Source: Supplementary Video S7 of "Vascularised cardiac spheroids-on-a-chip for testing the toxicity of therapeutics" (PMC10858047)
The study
The authors make spheroids from human iPSC-derived cardiomyocytes, primary human cardiac endothelial cells and cardiac fibroblasts (4:2:1, about 3,800 cells each), embed them in fibrin gel with HUVECs (human endothelial cells that form a vessel network) in the 3 mm central well of a PDMS microfluidic chip, and use this model to test drug effects on the heart tissue.

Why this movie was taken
It is a carrier control for the drug test, with no drug. The spheroid had been in the chip for 10 days; DMSO (0.1% in medium) was put into the medium side channels, and this clip was taken 3 min later. Companion clips show the chip before and 120 min after injection. Bright field, 10X objective, single panel, no fluorescent markers. The methods say videos were shot at 60 frames per second and beats counted by eye; the frame interval of this file is not confirmed. No clock or scale bar.

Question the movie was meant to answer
Does the spheroid contract 3 min after the carrier is added, and if so how often?

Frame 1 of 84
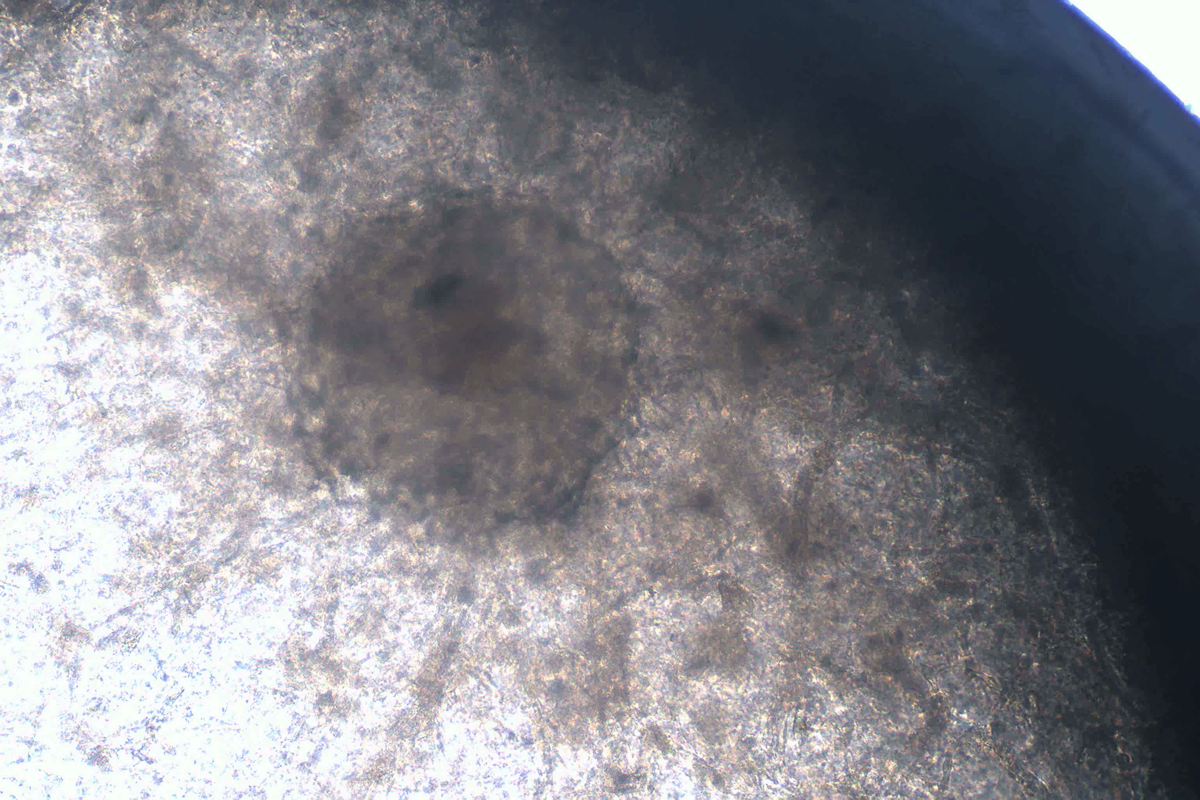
The spheroid is a miniature heart tissue: iPSC-derived cardiomyocytes that do the beating, mixed with cardiac endothelial cells and fibroblasts that supply vascular cells and matrix. It appears as the dense, rounded body near the curved wall of the well, dark because many cell layers scatter and absorb the transmitted light. Its lower margin is knobbly with individual cells or small cell groups, and it sits within the surrounding fibrin rather than apart from it. The gel is crowded with granular material and faint elongated strands, which are probably HUVEC cords or stretched fibroblasts; bright field cannot tell these apart or show whether any has a lumen.

In such tissue, spontaneously depolarising cardiomyocytes pass excitation through gap junctions, calcium enters and is released from the sarcoplasmic reticulum, and sarcomeres shorten together. The fibrin and its cells resist each contraction and should be tugged by it. Here 0.1% DMSO has been in the side channels for 3 min, so the test is whether the carrier alone disturbs this rhythm; how much has reached the spheroid is unknown.

The spheroid is intact and compact after 10 days, with no obvious break-up. One frame cannot show whether it is contracted, relaxed or beating at all.

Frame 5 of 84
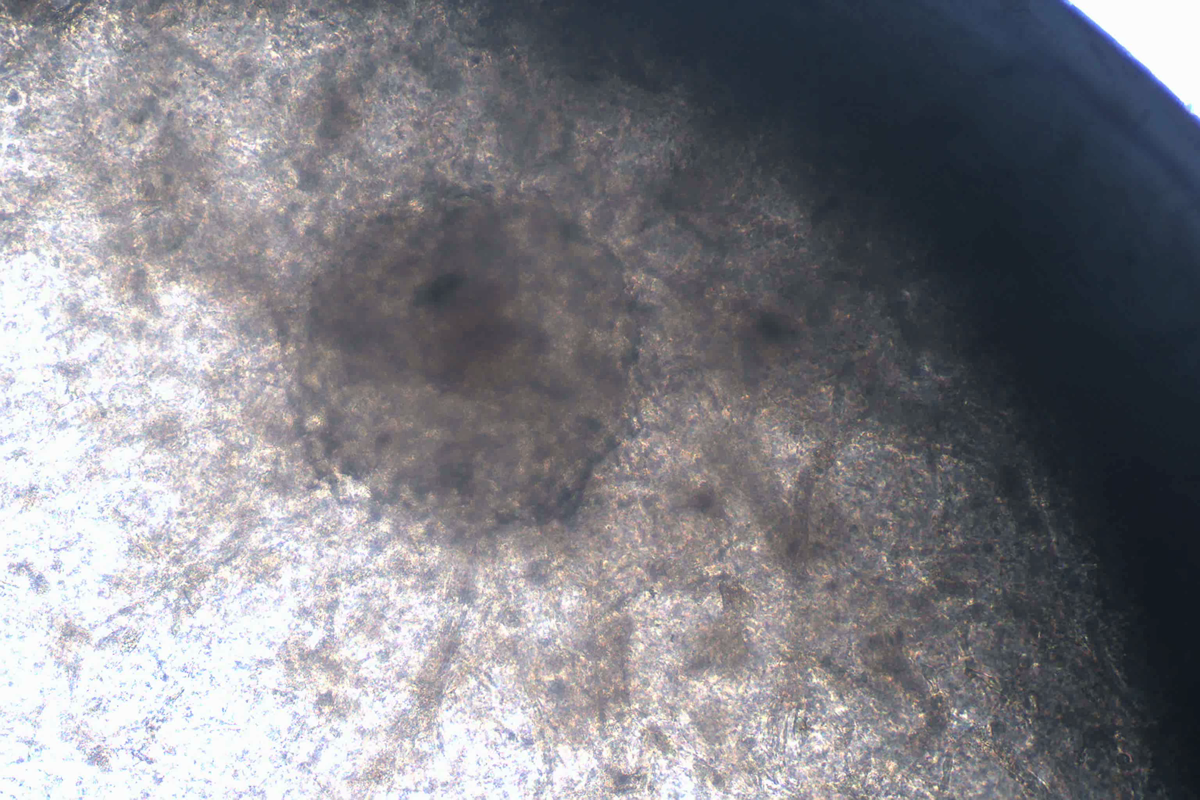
The spheroid is relaxing from a contraction that was already under way when the clip began. The surrounding gel eases away from the spheroid on most sides by roughly 0.4% of the spheroid's radius, mostly between frames 1 and 2, with a slower tail to frame 5. The margin cells and the dense core change so little that the release is easier to see in the gel than in the tissue itself.

This fits cardiomyocytes pumping calcium back into the sarcoplasmic reticulum and out of the cell, so cross-bridges detach and the stretched fibrin pulls the tissue back to its resting shape. A fast release followed by a slow tail is what an elastic gel around relaxing muscle should give. The first frame is coded differently from the next ones, so its size is less certain than its direction. Only the end of one beat has been seen, so no rate and no DMSO effect can be judged yet.

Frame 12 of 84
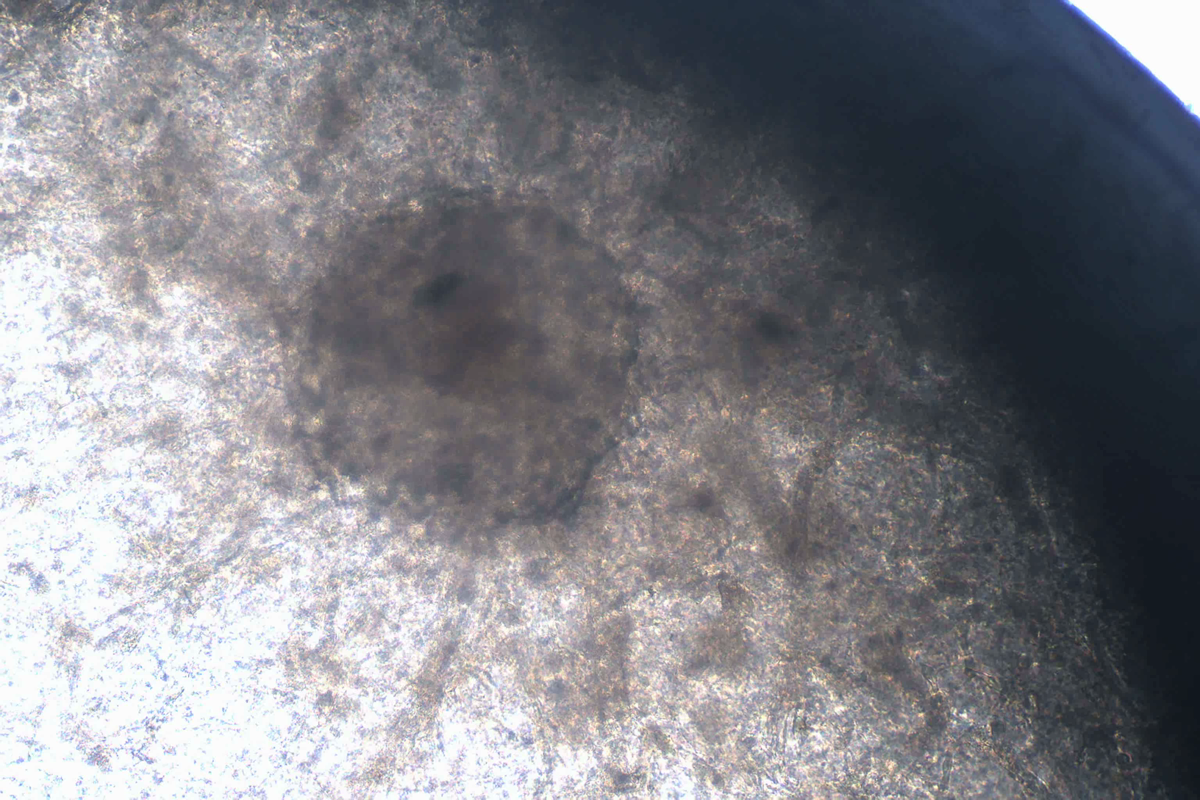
The spheroid rests until about frame 9 and then contracts, pulling the gel around it inward from all sides. The first small pull comes at frames 10 and 11 and the main stroke at frame 12, when the nearby fibrin has moved toward the spheroid by about 0.6% of its radius. The bright gap beside the lower left margin cells narrows and the grain of the tissue blurs as it moves.

Movement that converges on the spheroid is the signature of cardiomyocytes shortening together: excitation spreads through gap junctions, calcium leaves the sarcoplasmic reticulum, and cross-bridges pull the margin and the attached fibrin inward. Drift would carry everything one way, and a focus change would enlarge or blur the whole field. The travel is small, probably because the gel and the non-beating cells resist it. This is a beat on its way up; a single stroke gives no rate and no reading on DMSO.

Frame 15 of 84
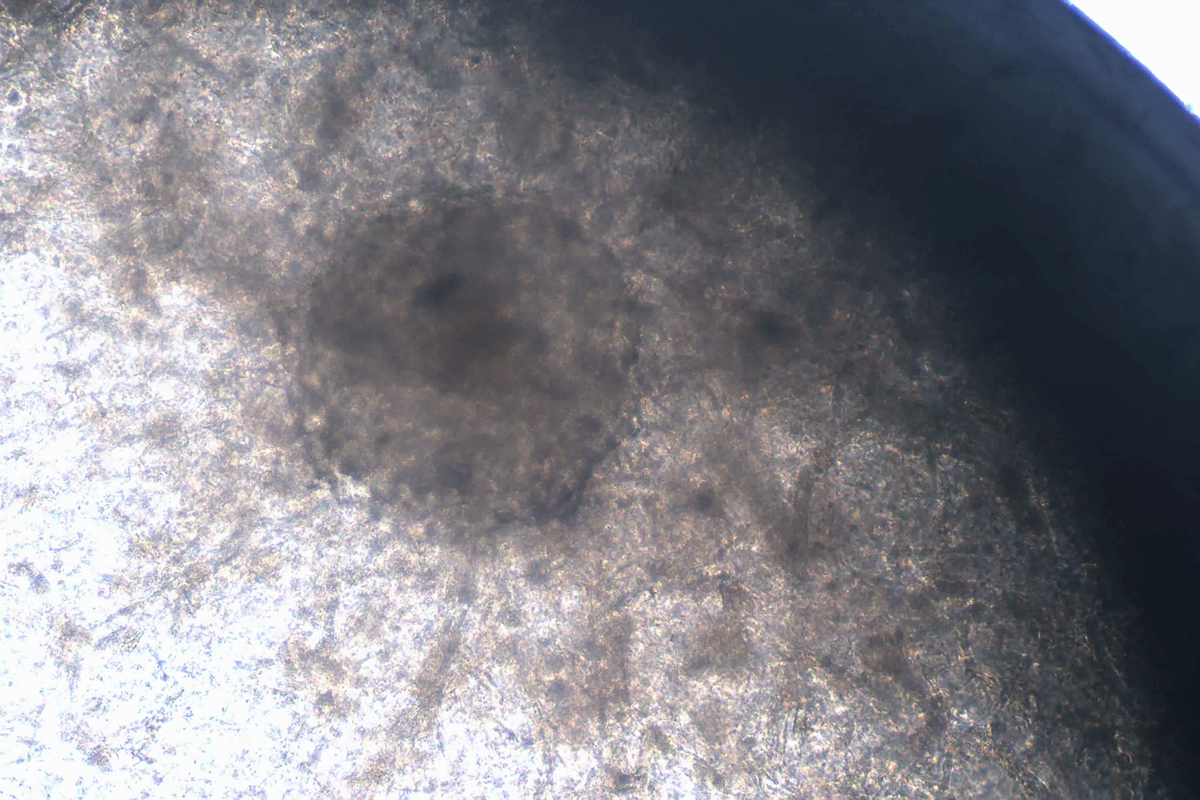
The spheroid is relaxing after its contraction at frame 12. The gel that was drawn in moves back outward, partly by frames 13 and 14 and mostly by frame 15, while the lower tissue regains its grain and the bright gap beside the lower left margin cells reopens. The dark spot in the upper core moves least, as expected near the centre of a tissue shortening from several sides, although compression could hide small shifts there.

Relaxing cardiomyocytes take calcium back into the sarcoplasmic reticulum and let their cross-bridges detach, and the stretched fibrin then helps to restore the resting shape. The return takes longer than the main inward stroke, as it does in heart muscle, where calcium clearance is slower than calcium release. This completes the visible course of one beat, about five or six frames from first pull to near rest. At 60 frames per second that would be only 0.1 s, short for an iPSC-cardiomyocyte twitch, so the true frame interval may be longer.

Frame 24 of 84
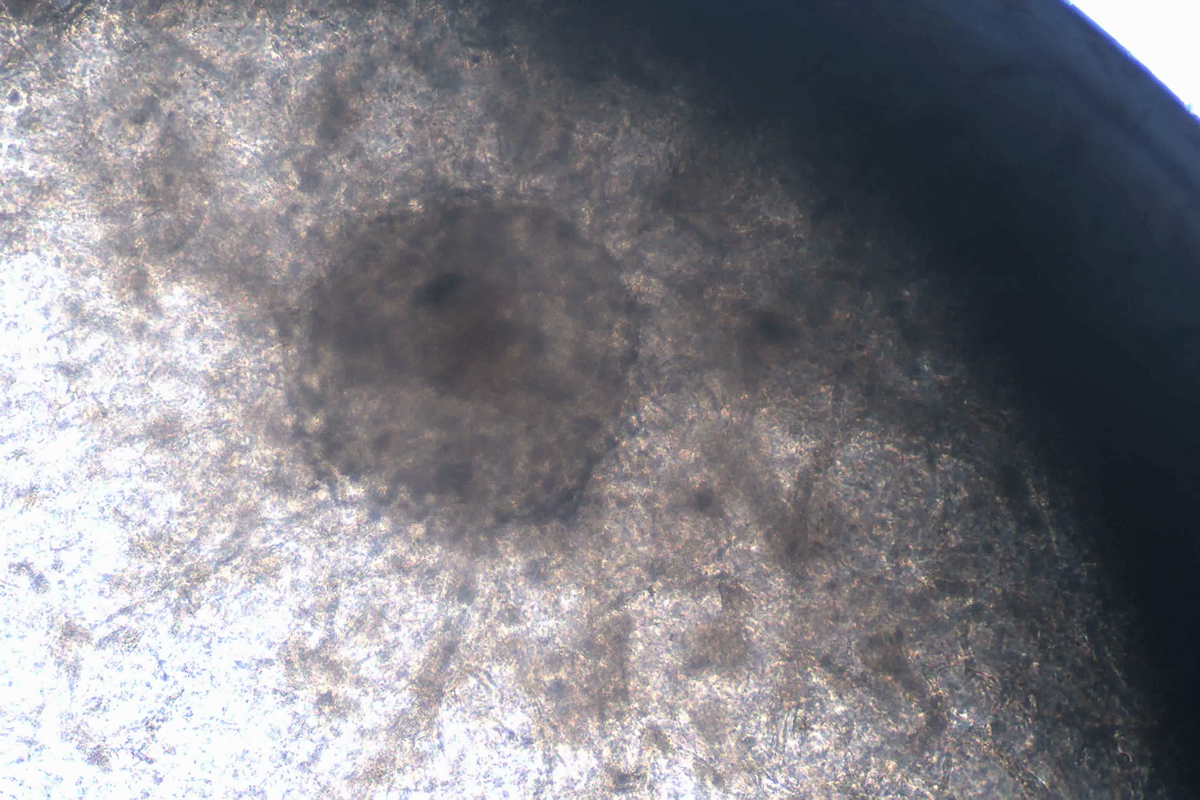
The spheroid finishes relaxing, rests, and then contracts again. From about frame 17 to 22 the margin and gel are nearly still. At frame 23 the gel starts to move inward, and by frame 24 it has been pulled toward the spheroid by about 0.6% of its radius, the same travel as at frame 12. The bright margin cells at the lower left dim and the gap beside them narrows as the tissue shifts.

A resting phase followed by an equal stroke is what pacemaking cardiomyocytes produce: membrane potential drifts to threshold, gap junctions carry the excitation through the tissue, and calcium release shortens the sarcomeres again. The similar travel suggests that about as many cells were recruited as before. The two peaks are 12 frames apart. At 60 frames per second that would be about 300 beats per minute, implausibly fast for this tissue, so a longer true frame interval is more likely than a false beat. One interval does not yet show regularity or any effect of DMSO.

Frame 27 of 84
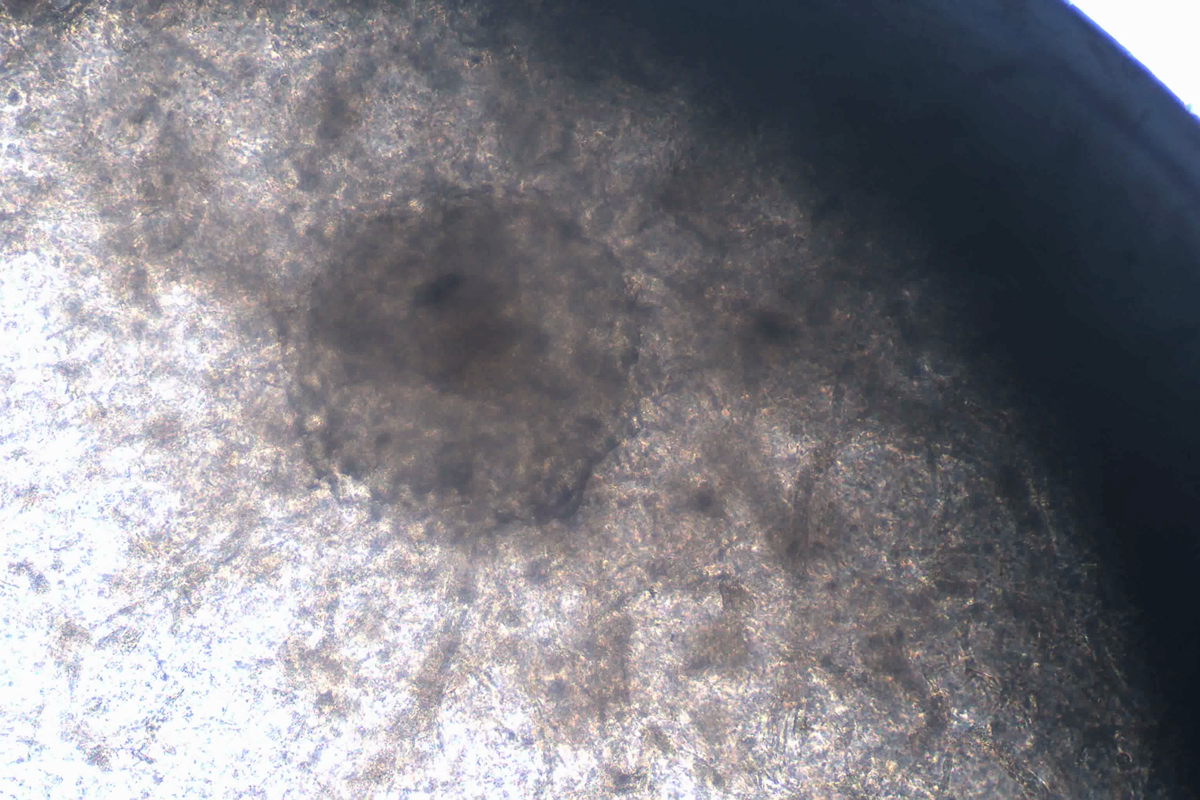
The spheroid relaxes from its contraction at frame 24. The gel moves back away from it, partly by frames 25 and 26 and mostly by frame 27, while the lower edge sharpens and the bright gap beside the lower left margin cells widens again. The dark spot in the upper core hardly moves.

This outward recoil on most sides is what relaxing cardiomyocytes should allow: calcium is pumped away, cross-bridges detach, and the fibrin stretched by the pull springs back. The return follows the same course as the one after frame 12, so the two beats are alike in travel and in duration. A contraction of constant size and shape suggests that calcium release and re-uptake are complete in each cycle, without fusion of one beat into the next. Some sharpening is due to video encoding, but encoding would not move the gel outward from the spheroid. Two beats are still too few for a steady rate, and nothing here yet separates DMSO from untreated rhythm.

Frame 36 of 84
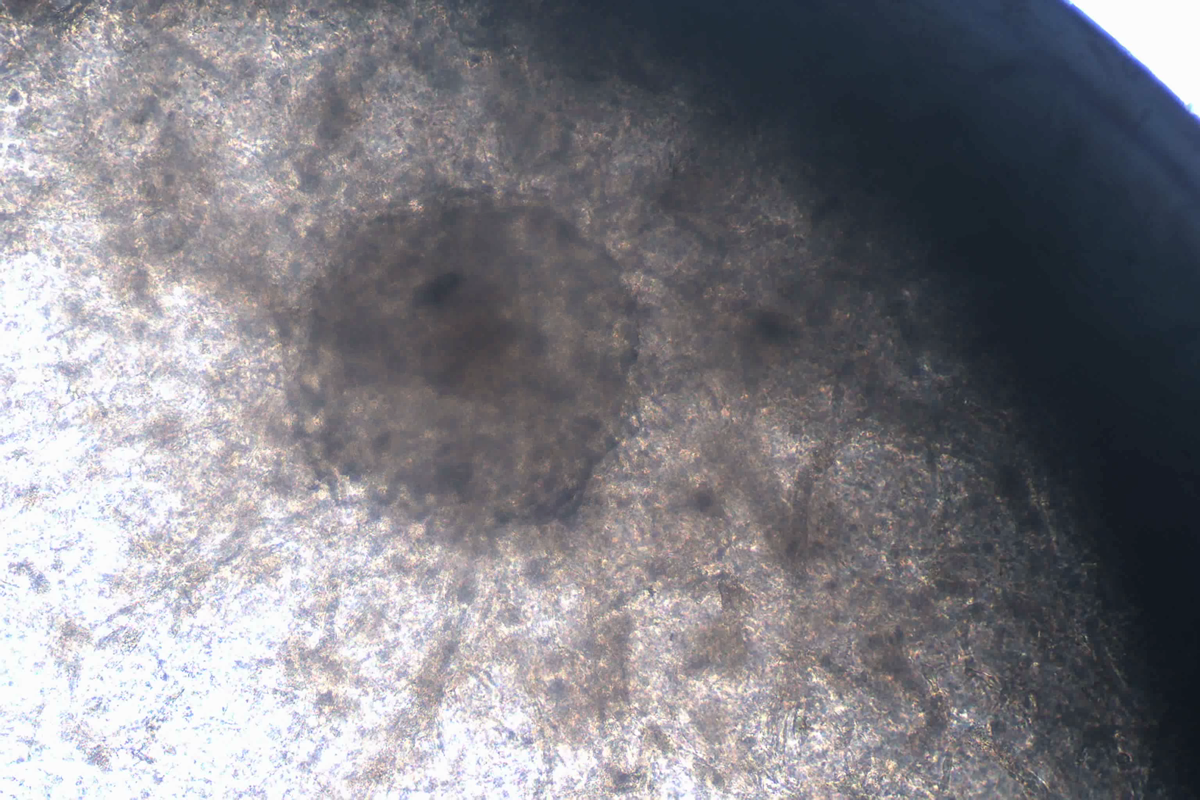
The spheroid rests through most of this interval and then contracts a third time within the clip's view of peak strokes. From about frame 30 to 34 the margin, lower tissue and gel are almost still. The inward pull begins at frame 35 and is nearly full at frame 36, with the gel drawn toward the spheroid from all sides and the gap beside the lower left margin cells narrowing.

The stroke again starts after a quiet phase, as expected when pacemaking cardiomyocytes reach threshold and recruit their neighbours through gap junctions. Its travel, about 0.5% of the spheroid's radius by frame 36, is close to that of the earlier strokes, so the tissue is not visibly weakening over these beats. The twelve frames between strokes now look like a rhythm. Converting it to a rate needs the true frame interval, because 60 frames per second would give about 300 beats per minute. Without the untreated rhythm for comparison, no DMSO effect can be read.

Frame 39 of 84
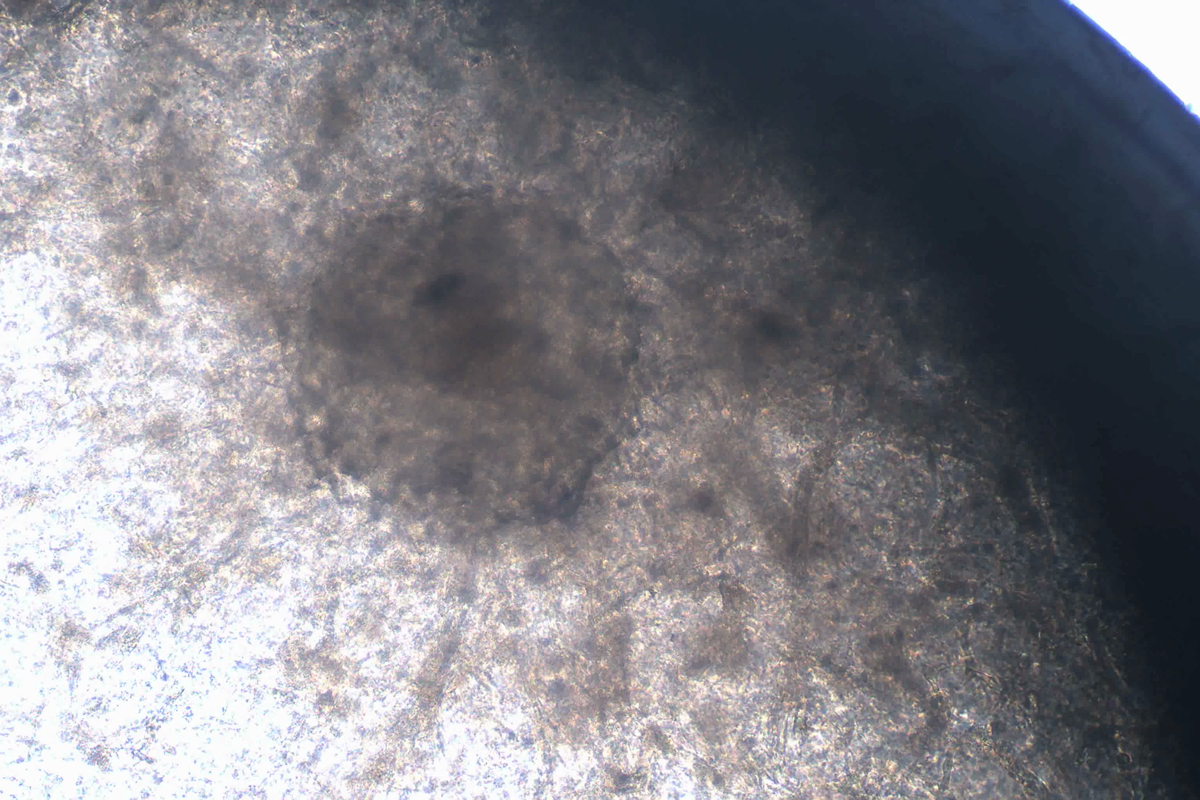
The spheroid holds its contraction through frame 37 and then relaxes. The gel stays drawn in at frame 37, moves partly outward at frame 38 and is mostly back by frame 39, while the bright gap beside the lower left margin cells reopens. The movement is in the gel on all sides of the spheroid as well as in its lower half, so this is the whole tissue letting go rather than a local change.

The widening gap therefore belongs to relaxation: cardiomyocytes pump calcium back into the sarcoplasmic reticulum, cross-bridges detach, and margin cells return to their resting position with the recoiling fibrin. The beat lasts about five frames from first pull to near rest, like the earlier ones. In single iPSC-derived cardiomyocytes a beat lasts about 0.26 s at half height [PMC3356329], far longer than these few frames at 60 per second, so the true frame interval is probably longer. Rhythm and travel are unchanged over these beats, but a DMSO effect still needs the untreated clip.

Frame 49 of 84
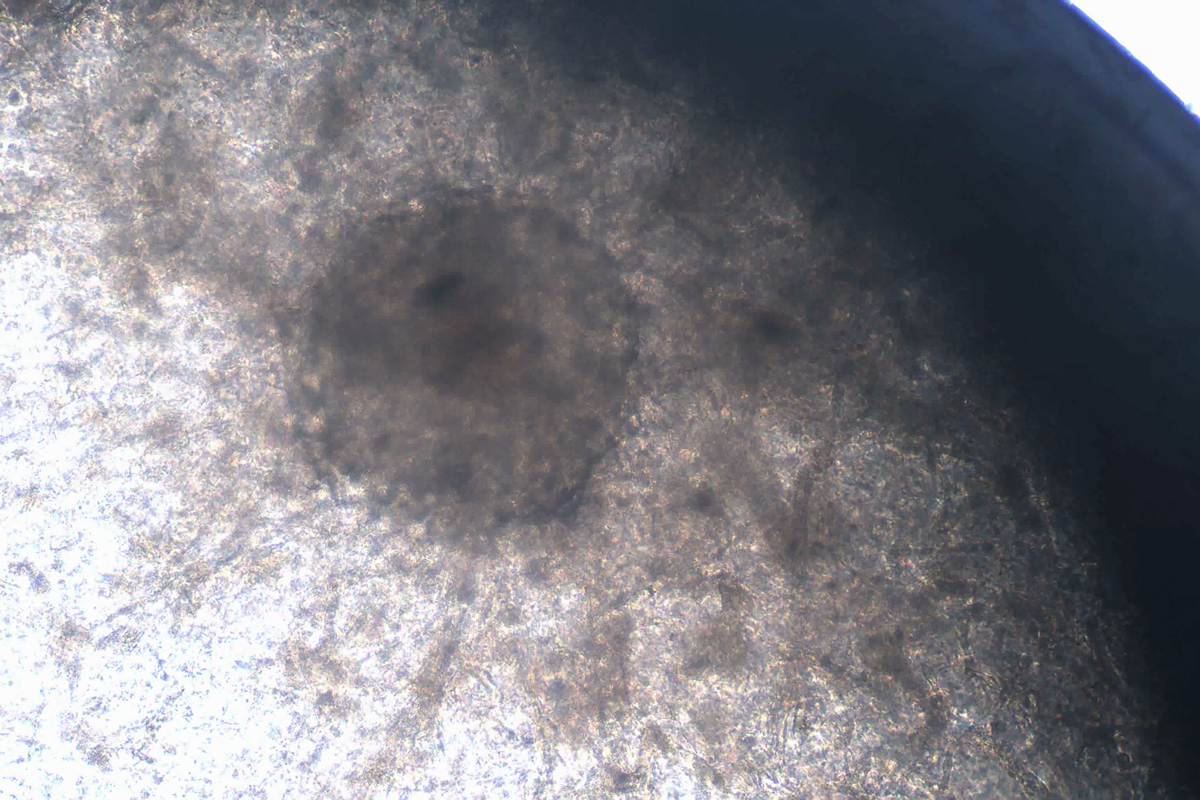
The spheroid completes its relaxation, rests from about frame 42 to 46, and then contracts again. The gel begins to move inward at frames 47 and 48 and reaches about 0.6% of the spheroid's radius at frame 49. The gap beside the lower left margin cells narrows and a bright cell beside it dims as the tissue slides past, while the dark core spot moves little.

Each stroke has followed the same sequence: a quiet phase while pacemaking cardiomyocytes drift to threshold, a small first pull, then a fast main shortening once calcium release has engaged most sarcomeres. The peaks at frames 12, 24, 36 to 37 and 49 are 12 to 13 frames apart, so the rhythm is steady and the travel equal. That argues for one pacing source capturing the whole tissue rather than competing groups. At 60 frames per second the rate would exceed 280 per minute, so the frame interval is probably longer. Steady beating shows that the carrier has not stopped the tissue by 3 min.

